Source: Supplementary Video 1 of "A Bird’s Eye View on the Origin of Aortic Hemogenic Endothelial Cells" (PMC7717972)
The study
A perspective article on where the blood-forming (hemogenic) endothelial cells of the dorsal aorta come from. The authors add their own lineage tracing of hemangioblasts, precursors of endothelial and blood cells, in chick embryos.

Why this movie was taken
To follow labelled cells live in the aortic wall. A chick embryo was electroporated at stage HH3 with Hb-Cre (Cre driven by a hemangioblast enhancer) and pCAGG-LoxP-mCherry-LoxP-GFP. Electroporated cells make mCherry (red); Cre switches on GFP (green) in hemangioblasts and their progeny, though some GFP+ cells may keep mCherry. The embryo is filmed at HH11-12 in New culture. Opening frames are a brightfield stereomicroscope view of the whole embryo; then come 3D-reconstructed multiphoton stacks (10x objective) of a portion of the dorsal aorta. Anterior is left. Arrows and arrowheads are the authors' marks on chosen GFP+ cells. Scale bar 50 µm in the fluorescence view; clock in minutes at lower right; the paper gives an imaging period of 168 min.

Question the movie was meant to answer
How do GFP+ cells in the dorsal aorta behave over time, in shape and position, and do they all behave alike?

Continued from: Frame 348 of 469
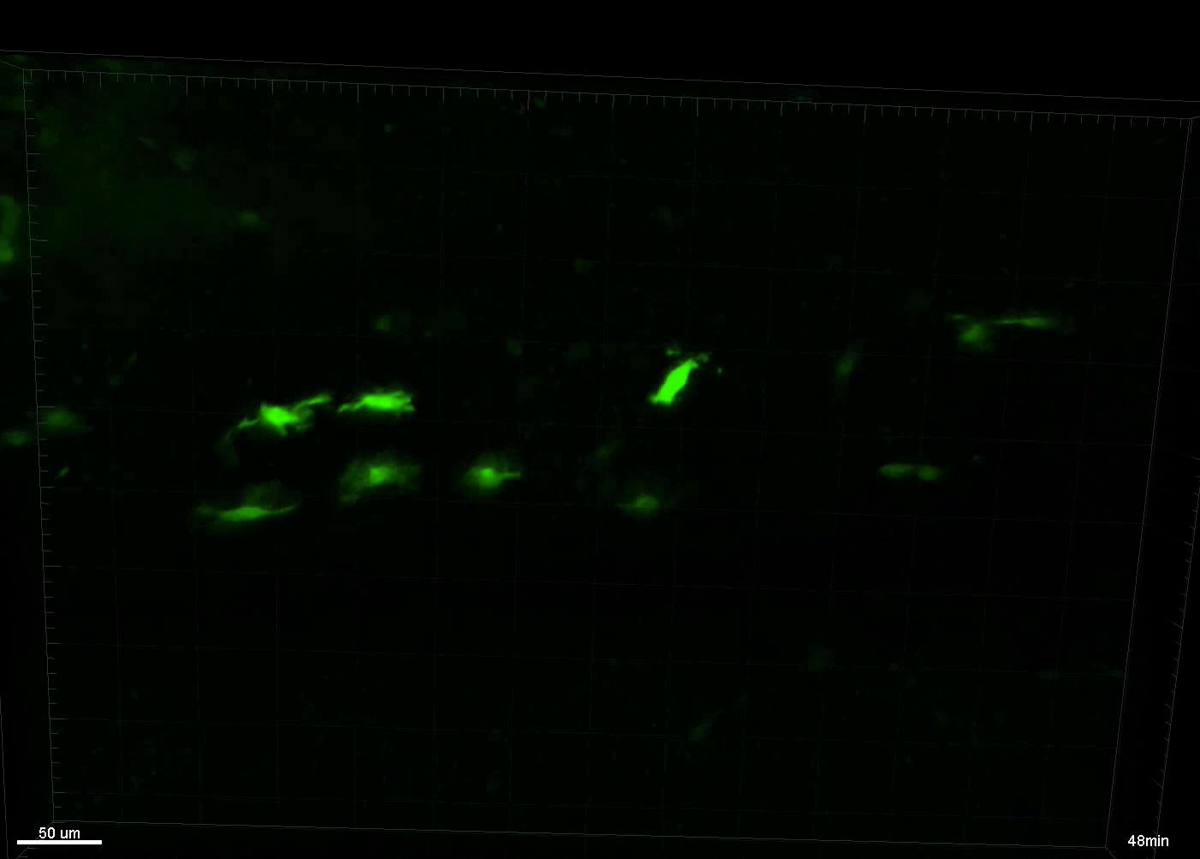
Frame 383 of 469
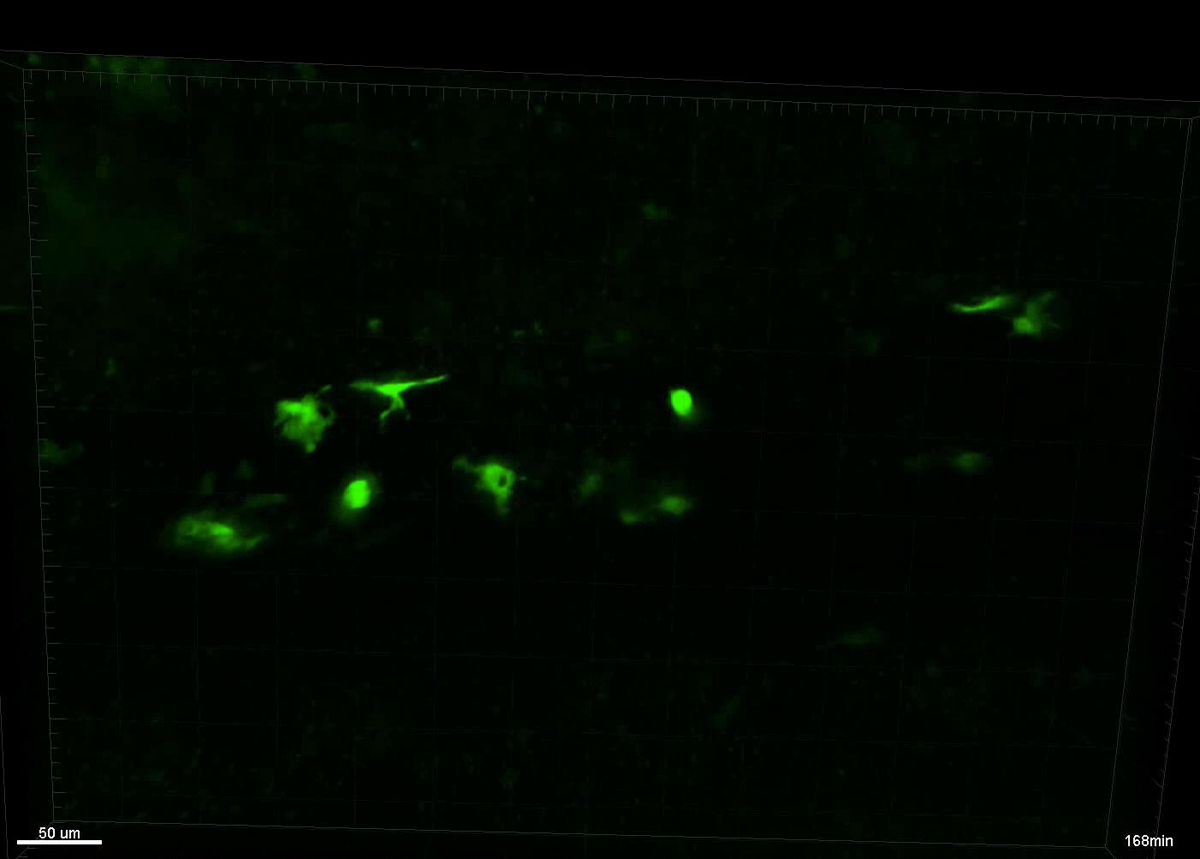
The two arrowheaded GFP+ cells round up within about half an hour of each other, on opposite sides of the aorta, but at different speeds. Both are still spread at 69 min. The spindle collapses by 75 min, stays knobbly to about 86 and is spherical by 103; the medial cell draws in gradually, holding a rearward process until 96, and is round by 100. The spindle leaves its lateral process behind; this breaks into dots and is gone by 148 min. That suggests the cell body contracted faster than the tip could detach. Both then stay compact for over an hour, longer than a typical mitosis, without dividing; slow death remains possible, and the knobbly surface could reflect either strong cortical contraction or stress.

Compaction alone does not set these cells apart. The rear cell from the former strand also shortens to a stubby wedge at 62-93 min, then re-spreads into a thin lengthwise process with medial branches, so it probably kept or rebuilt its adhesions. The posterior arrowed cell bunches around 100-106 min and extends again as two lobes. What distinguishes the rounded cells is sustained loss of protrusions, compatible with an early hemogenic change but not proof of blood fate.

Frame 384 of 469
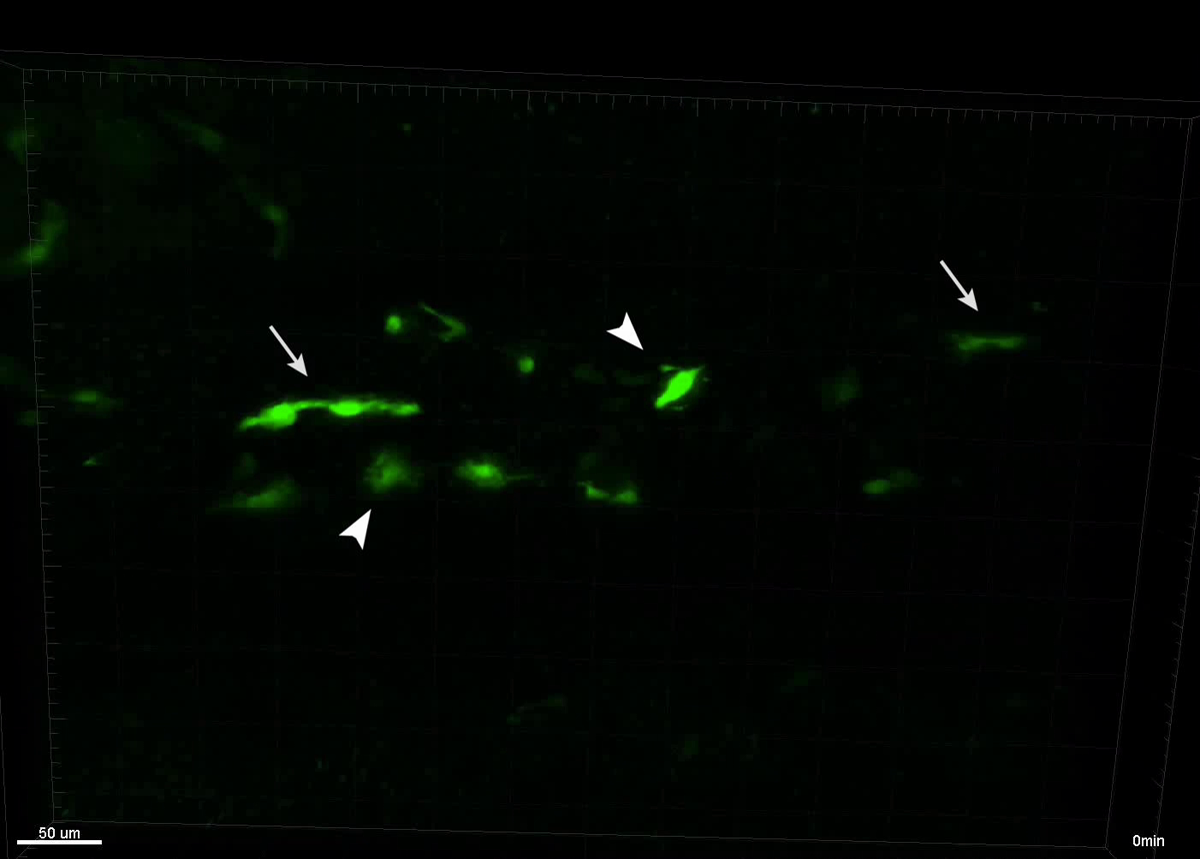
The aortic cells have not reverted: the recording restarts at 0 min with the authors' marks, again placing the outcome directly beside its starting state. The medial arrowheaded cell is diffuse and dim at 0 min but smooth and bright at 168 min. Its outline shrinks little while its total signal nearly doubles, so gathering existing GFP into a smaller outline is not enough; a thicker rounded shape, a shallower position and continued GFP production from the reporter's general promoter could all contribute. Medial neighbours that stay spread brighten too, so brightening neither requires fresh enhancer activity nor marks rounding.

Displacement along the medial row is graded: front cells end farther forward, the middle one hardly moves, and rear cells end farther backward. This strengthens passive stretching with the tissue over independent migration. In this row, anterior cells also drift medially and posterior ones laterally, by about 5 degrees overall, which suggests a slight turn of the tissue; the lateral row follows less regularly, as the rear strand cell moves the other way.

Anteriorly, the two rows end about 20 µm farther apart, whereas at mid-vessel their spacing is unchanged. The anterior aorta may be widening, perhaps as its lumen opens, but with few labelled cells and no visible lumen this remains a guess.

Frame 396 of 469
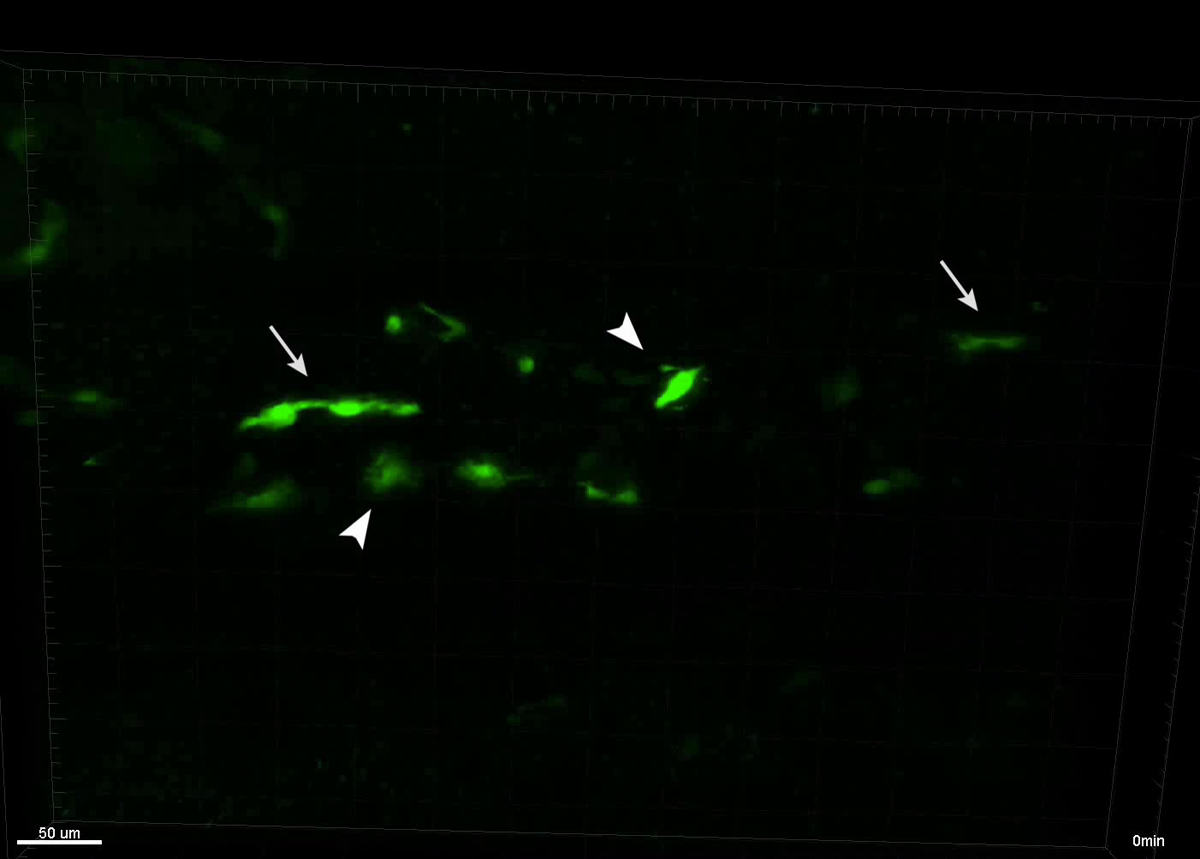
The aortic cells have not changed: the clock still reads 0 min, and every GFP+ cell keeps its shape, brightness and place, so this is the baseline held before another replay.

Knowing the outcome, this starting state shows that GFP level does not predict which cells will round up. The spindle is among the brightest cells and the medial arrowheaded cell among the dimmer ones, yet both later become compact, while the equally bright anterior strand stays spread. That fits GFP as a record of ancestry whose brightness depends partly on plasmid copies and depth, rather than a measure of blood-forming state. Poor alignment with the vessel at the start is a better shared feature of the two cells that round, perhaps reflecting weaker anchorage in the wall. With only four cells, probably chosen for their later behaviour, that remains a guess, and it gives no estimate of how common rounding is.

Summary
At HH11-12 the paired dorsal aortae are being assembled from mesodermal precursors into endothelial tubes. In this embryo, Hb-Cre left GFP in hemangioblast descendants, which were concentrated in the left aorta and the tissue lateral to it, and nearly absent across the midline although mCherry+ cells were plentiful there. GFP records ancestry, not blood-forming state.

At 0 min most aortic GFP+ cells lay lengthwise, but the two arrowheaded cells were oblique or diffuse. By 17 min the strand and the medial arrowheaded cell had lengthened, and at 44 min the anterior strand opened into two cells. The arrowheaded cells were still spread at 69 min; the spindle collapsed by 75 and the medial cell drew in gradually, so that both were round by about 100. The spindle left behind a process that broke up by 148 min. Both stayed compact to 168 min. Arrowed cells shortened, bunched, branched and re-spread, remaining irregular. Cells were also carried apart along the vessel, probably by tissue elongation. The wall was therefore active, probably through changing adhesion and cortical tension, although neither was measured. No cell was seen to leave it.

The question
GFP+ aortic cells do not all behave alike. Arrowed cells keep remodelling and end spread (frames 298, 348, 383), although one shortened for about half an hour, whereas arrowheaded cells lose their protrusions and stay round (frames 348, 383, 293). Positions change modestly: the spindle's centre shifts about 10 µm, and the medial arrowheaded cell about 20 µm in step with its neighbours, so directed migration is not evident (frames 298, 384). The movie answers the question of shape and position clearly for these four marked cells or groups, but only partly for the population, because they were chosen by the authors from one embryo. It does not show whether rounded cells become blood, divide later or die.

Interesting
First, the two rounding cells compact within about half an hour of each other on opposite sides of the aorta, one abruptly and one gradually. A shared trigger, such as onset of flow or a diffusible signal, is possible, but with two cells coincidence is equally plausible. Film more embryos, with and without heartbeat, and stain the same cells for Runx1, cleaved caspase-3 and phospho-histone H3.

Second, the anterior strand opens a gap at 44 min, and the rear cell later re-spreads. Endothelial neighbours may exchange contacts while the vessel lengthens. I am fairly sure of the visible separation, but not that contact was lost, since unlabelled cytoplasm could bridge it. Label membranes and VE-cadherin live.

Third, the medial row lengthens by about a fifth, and a cell at the anterior end of the lateral edge moves about 25 µm forward in 80 minutes. Axis elongation may stretch the whole wall, with each cell's own motility added to it, as in quail vessels (PMC2939056). My confidence is moderate, given few cells and a tilted projection. Track all nuclei in 3D in endothelium, somites and notochord, then slow axis elongation locally.

